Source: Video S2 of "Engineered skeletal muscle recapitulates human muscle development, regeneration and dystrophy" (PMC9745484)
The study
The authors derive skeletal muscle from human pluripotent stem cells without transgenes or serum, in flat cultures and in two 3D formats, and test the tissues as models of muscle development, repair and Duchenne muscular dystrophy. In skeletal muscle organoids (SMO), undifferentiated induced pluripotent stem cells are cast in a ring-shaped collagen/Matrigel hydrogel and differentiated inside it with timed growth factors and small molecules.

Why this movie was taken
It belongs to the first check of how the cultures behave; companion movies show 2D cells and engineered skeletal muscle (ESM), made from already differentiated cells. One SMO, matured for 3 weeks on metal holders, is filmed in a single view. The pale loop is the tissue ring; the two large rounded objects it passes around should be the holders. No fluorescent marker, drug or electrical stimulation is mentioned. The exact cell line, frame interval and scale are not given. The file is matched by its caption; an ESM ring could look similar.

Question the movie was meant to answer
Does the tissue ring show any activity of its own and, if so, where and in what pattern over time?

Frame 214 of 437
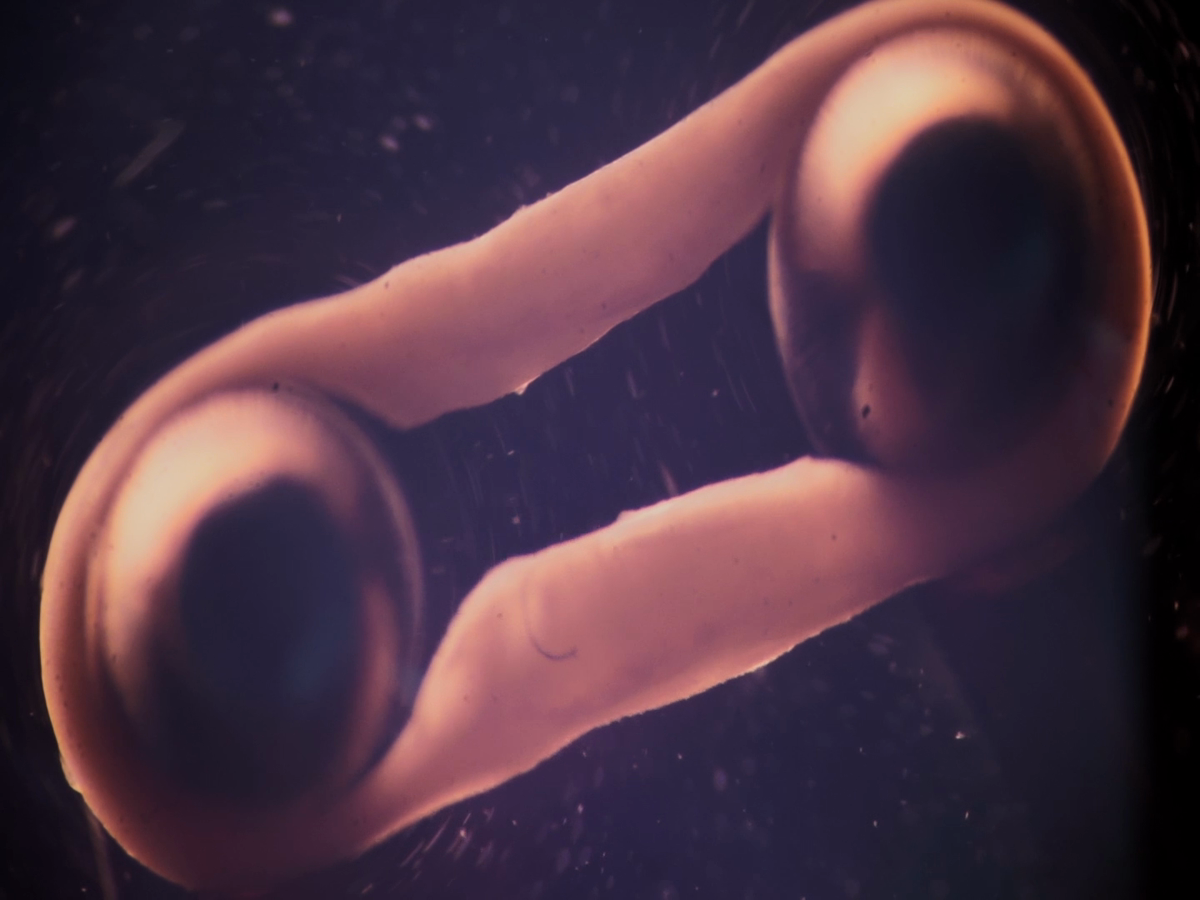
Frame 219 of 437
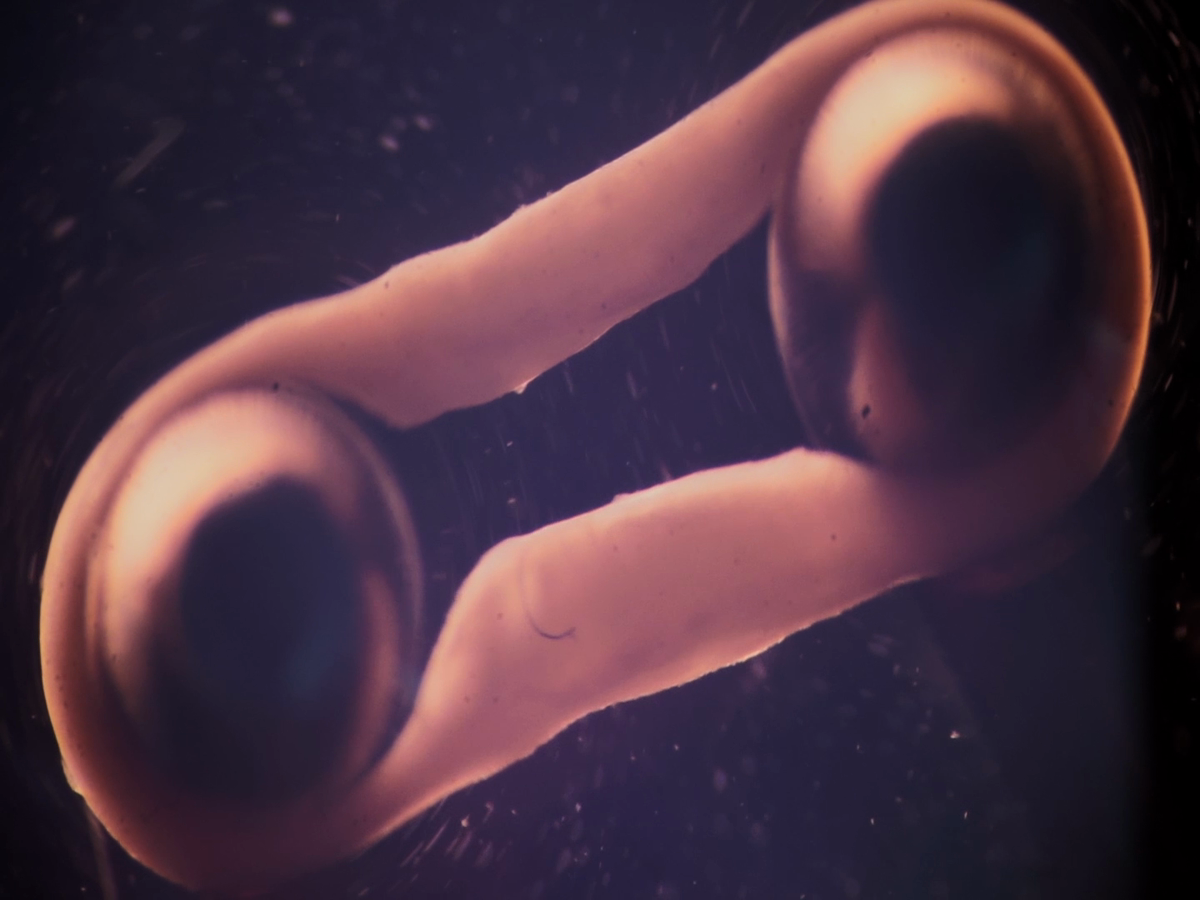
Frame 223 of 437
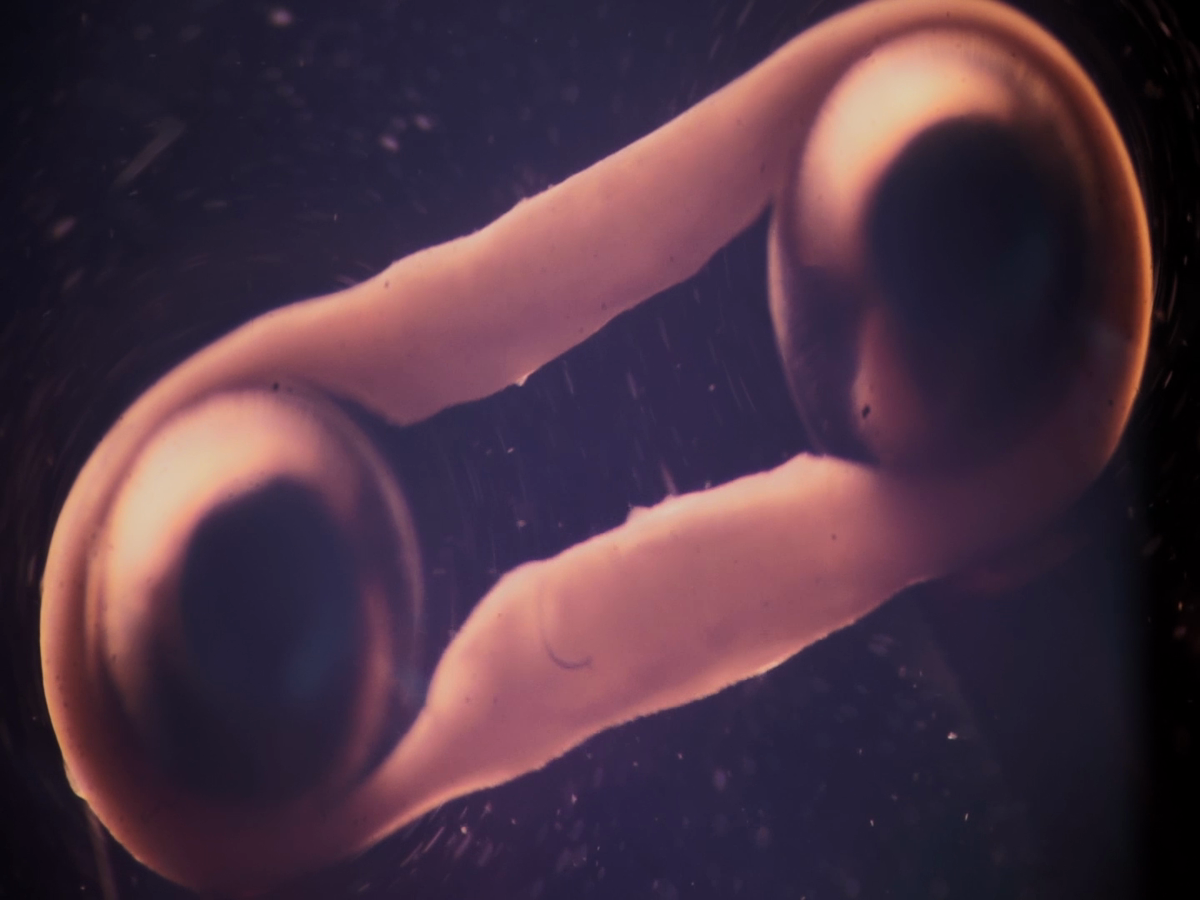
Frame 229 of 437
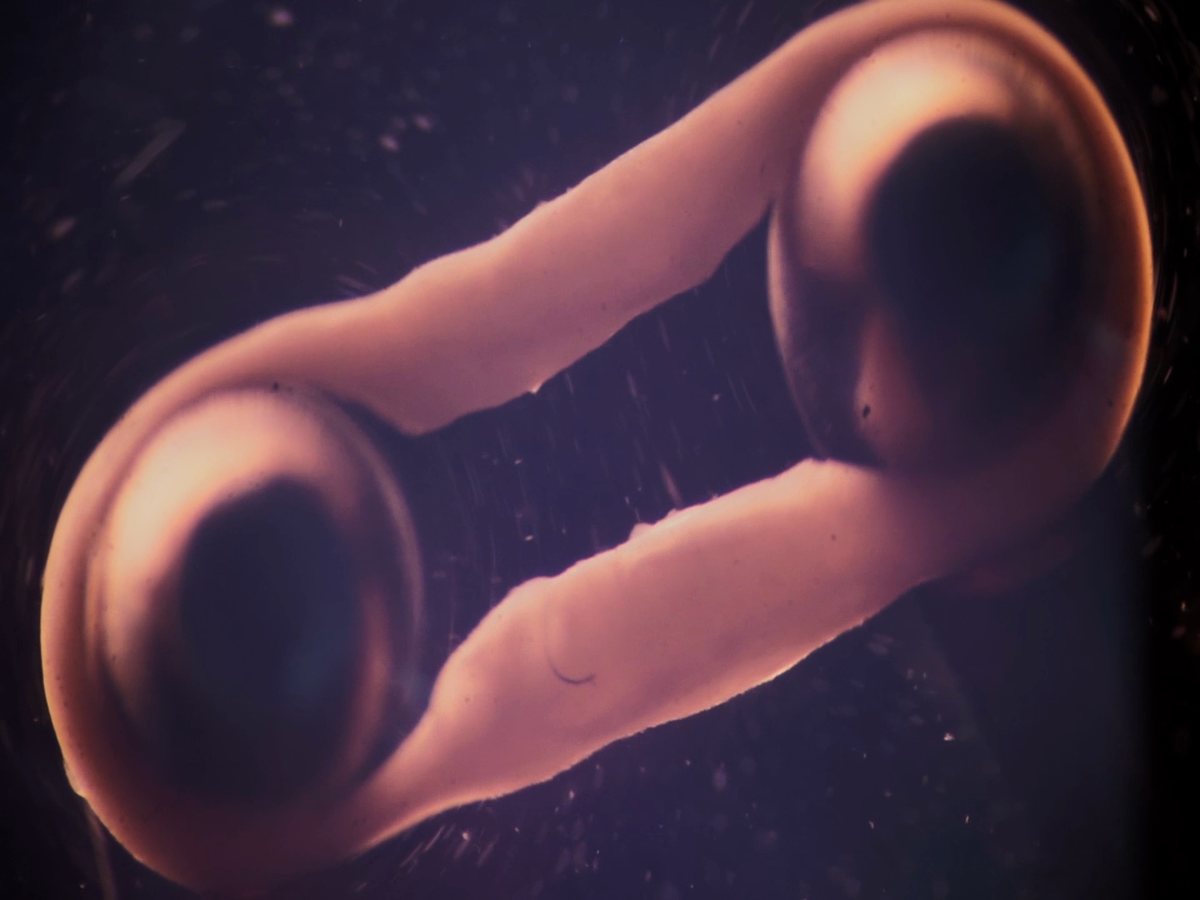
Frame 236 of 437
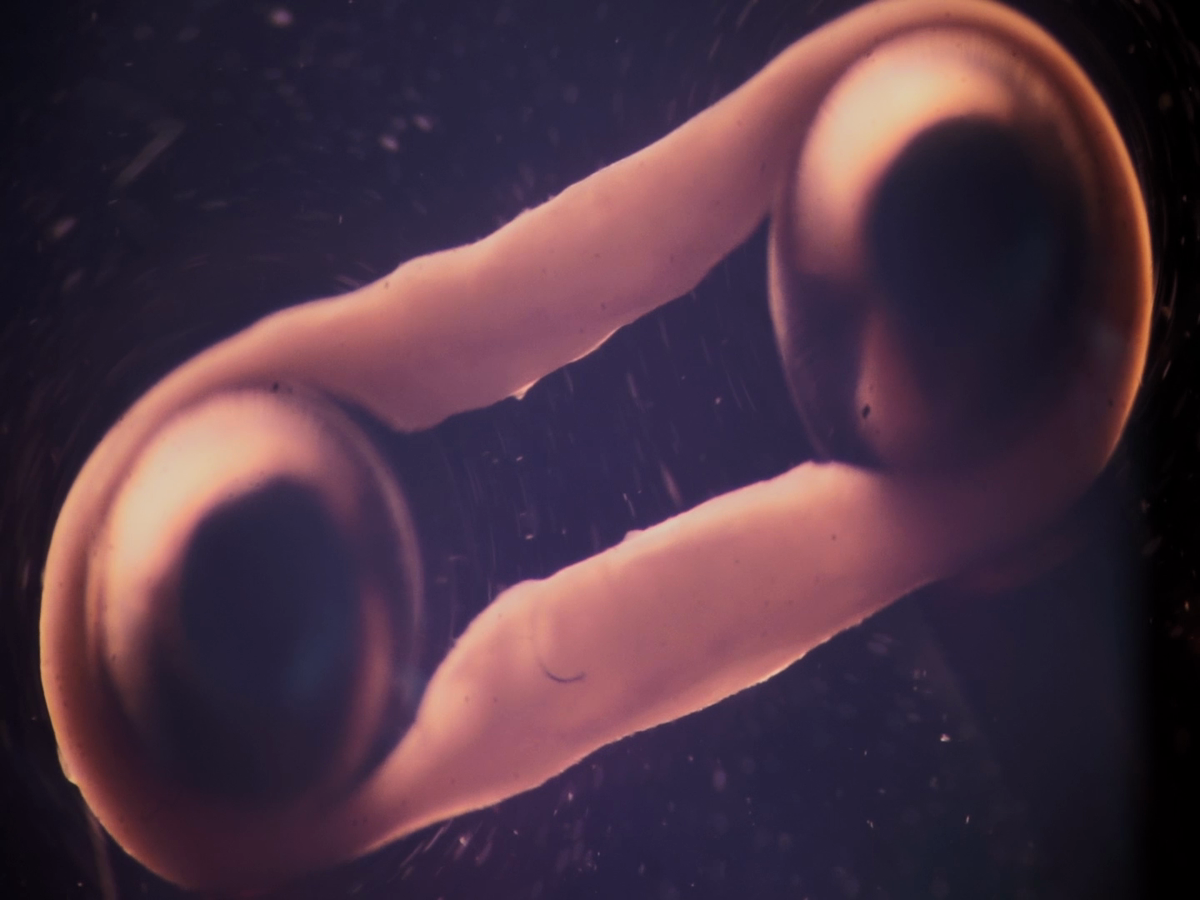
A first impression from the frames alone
Tissue landmarks travel around open loops, not back and forth, and both arms loop in the same sense. Seen: the filament goes inward (219), then toward the far holder (223), outward (229), back toward the near holder (236) and inward again (244). The second cycle repeats this order (250, 253, 258, 268, 274). In the second cycle the upper-arm tag goes outward (253), toward the far holder (258), inward (262) and toward the near holder (268). Both landmarks circle in the same sense as viewed, with the upper arm later. The notes describe these steps separately but not as an orbit. Inference: one fibre group pulling and then recoiling along the same path would not enclose an area, so at least two forces out of phase are needed. A shared sense is also informative, because mirror-image arms acting alike might be expected to give mirror-image loops. A circulating pull around the ring could give a shared sense, but so could a swirl of medium or stored twist.

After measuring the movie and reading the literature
Shortening travels along both arms of muscle ring
In one lab-grown human muscle ring, landmarks on both arms trace loops in the same direction, and a band of shortening sweeps one way along each arm twice, as if it circled the ring, although its passage around the two bends was not resolved.

What is untested comes first: this is one ring and one burst, recorded only as motion. Cause needs calcium or voltage imaging, a cut ring, blockers and a second SMO, and none is available here.

Does the tissue move back and forth, or orbit? It orbits. The lower-arm filament and upper-arm tag each trace two wide loops between frames 211 and 276, both clockwise as viewed, enclosing -495 and -825 px2 and -178 and -326 px2, against at most 0.02 px2 at rest. Of 16 usable landmarks, 12 go clockwise in both cycles. The exceptions lie near the holders, where two go weakly the other way and two change sign. The first reader's description holds, and the upper tag loops in the first cycle too.

The reader inferred two forces out of phase and listed a circulating pull as one option. Forces were not measured, but shortening was, through arm thickness. It sweeps rightward along the lower arm (216 to 223), then leftward along the upper arm (230 to 240), and repeats (242 to 251; 260 to 268): two of two laps. One turn in this direction fits the phases (0.83) better than synchrony (0.30), the opposite turn (0.29) or the best mirror spread (0.67). Landmark spacing agrees in 6 of 9 segments and disagrees in 3.

The weak link is the bends. The far bend peaks almost all at once, partly in reverse order, and the near bend is not cleanly ordered. So a band circling the whole ring is inferred from timing, at about 0.6. Nor is lap 2 uniformly stronger: 7 of 13 stations grow and 6 shrink, including the four near the start, so passive recoil may contribute.

If a band does circle, the same-sense loops follow, because it looks unchanged after half a turn of the ring. In the single ESM ring, four upper points loop clockwise and three of four usable lower points loop the other way, with no second lap. That contrast fits, but it is one ring, tracked coarsely.

Medium swirl is unlikely: a gap particle moves to and fro and an outside one drifts, though some near-arm particles move with the tissue. One view cannot exclude twist.

The paper says only that SMOs show contractile activity; its force plots are stimulated and whole-tissue. Circulating re-entrant waves are known in rings of human stem-cell heart muscle; my searches found none in skeletal rings. Several regions or neural cells firing in fixed order remains the main rival, at about 0.4. A cut ring should conduct once but never lap.

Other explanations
1. Regions firing in a fixed order twice, from several pacemakers or nerve-like cells (about 0.4 as the cause). For: bend passage is unresolved, and SMO nuclei occur in neural clusters. Against: the lower arm restarts within a few frames of the upper near end's peak (238-240, then 242-245). Movement alone cannot decide.

2. One active sweep followed by passive ringing (about 0.12). For: the start site is weaker in lap 2 (11.3 to 9.1 px), the filament's inward peak falls from 33 to 26 px, and a third swing is smaller. Against: 7 of 13 stations grow (lower far 6.3 to 10.3 px) and loop areas grow for filament and tag.

3. Mirror spread from one origin (about 0.07). Against: 0.67 v 0.83; the upper near end thins at 228-230 in lap 1.

4. Swirl of medium (about 0.04). Against: gap particle (716,395) moves in N from +8.5 to -10.4 with U within about 3 px; particle (967,735) outside the lower arm drifts steadily; background features stay still apart from brief tissue overlap. Caution: other particles close to the arms move in both directions with the tissue, some with poor matches, and particle loop areas were not computed. Medium dragged by tissue is the simplest reading.

5. Twist, rolling or depth motion (about 0.1 as main cause). Both edges shift together with about 10 px width change, but a single view cannot exclude it, and it could mimic thickening.

6. Tracking or stage artefact (below 0.02 for the loops): checks.

These overlap as contributors and need not sum to one.

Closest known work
Nearest opened: PMC7070090 (passages). Re-entrant waves arise spontaneously in rings of human iPSC-derived HEART cells, shown by calcium imaging, at up to 4 Hz. Same: human stem-cell ring and circulation. Differs: heart muscle and recorded excitation; here skeletal muscle organoid, about two laps, movement only. Left as new: same-sense landmark orbits and a two-lap, one-way order of shortening in one skeletal ring.

PMC7031392 (opened by passages): model of circulating waves in those cardiac rings; its references include paroxysmal starting and stopping of circulating waves.

PMC4337710 (opened by passages): spontaneous contractions and calcium transients in human myobundles; passages returned describe no circulating wave.

PMC12143780 (abstract only): extending wave along twitching frog sartorius fibres at about 5 m/s; local shortening stretching neighbours, but stimulated and not circulating.

PMC10604593 (abstract only): review of cardiac re-entry models. Skeletal searches returned no circulating contraction in a skeletal ring; title and abstract searches can miss one.

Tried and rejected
Wide-search matching jumped on faint spots; those loops were dropped. ESM holder patch (correlation 0.55) and two ESM lower points were dropped. ESM width maps are noisy near holders and at the left end, and its arms are not exactly simultaneous (mid and right peaks near kept frame 199, left parts 202-205 in event 1), so no travel direction is claimed for ESM. Material circulating around the ring was rejected: both arms move toward the far holder and back. Speed in mm/s is not given because frame rate and scale are unknown (about 67 px per frame by linear fit). The statement that lap 2 is stronger at most stations was narrowed to 7 of 13.

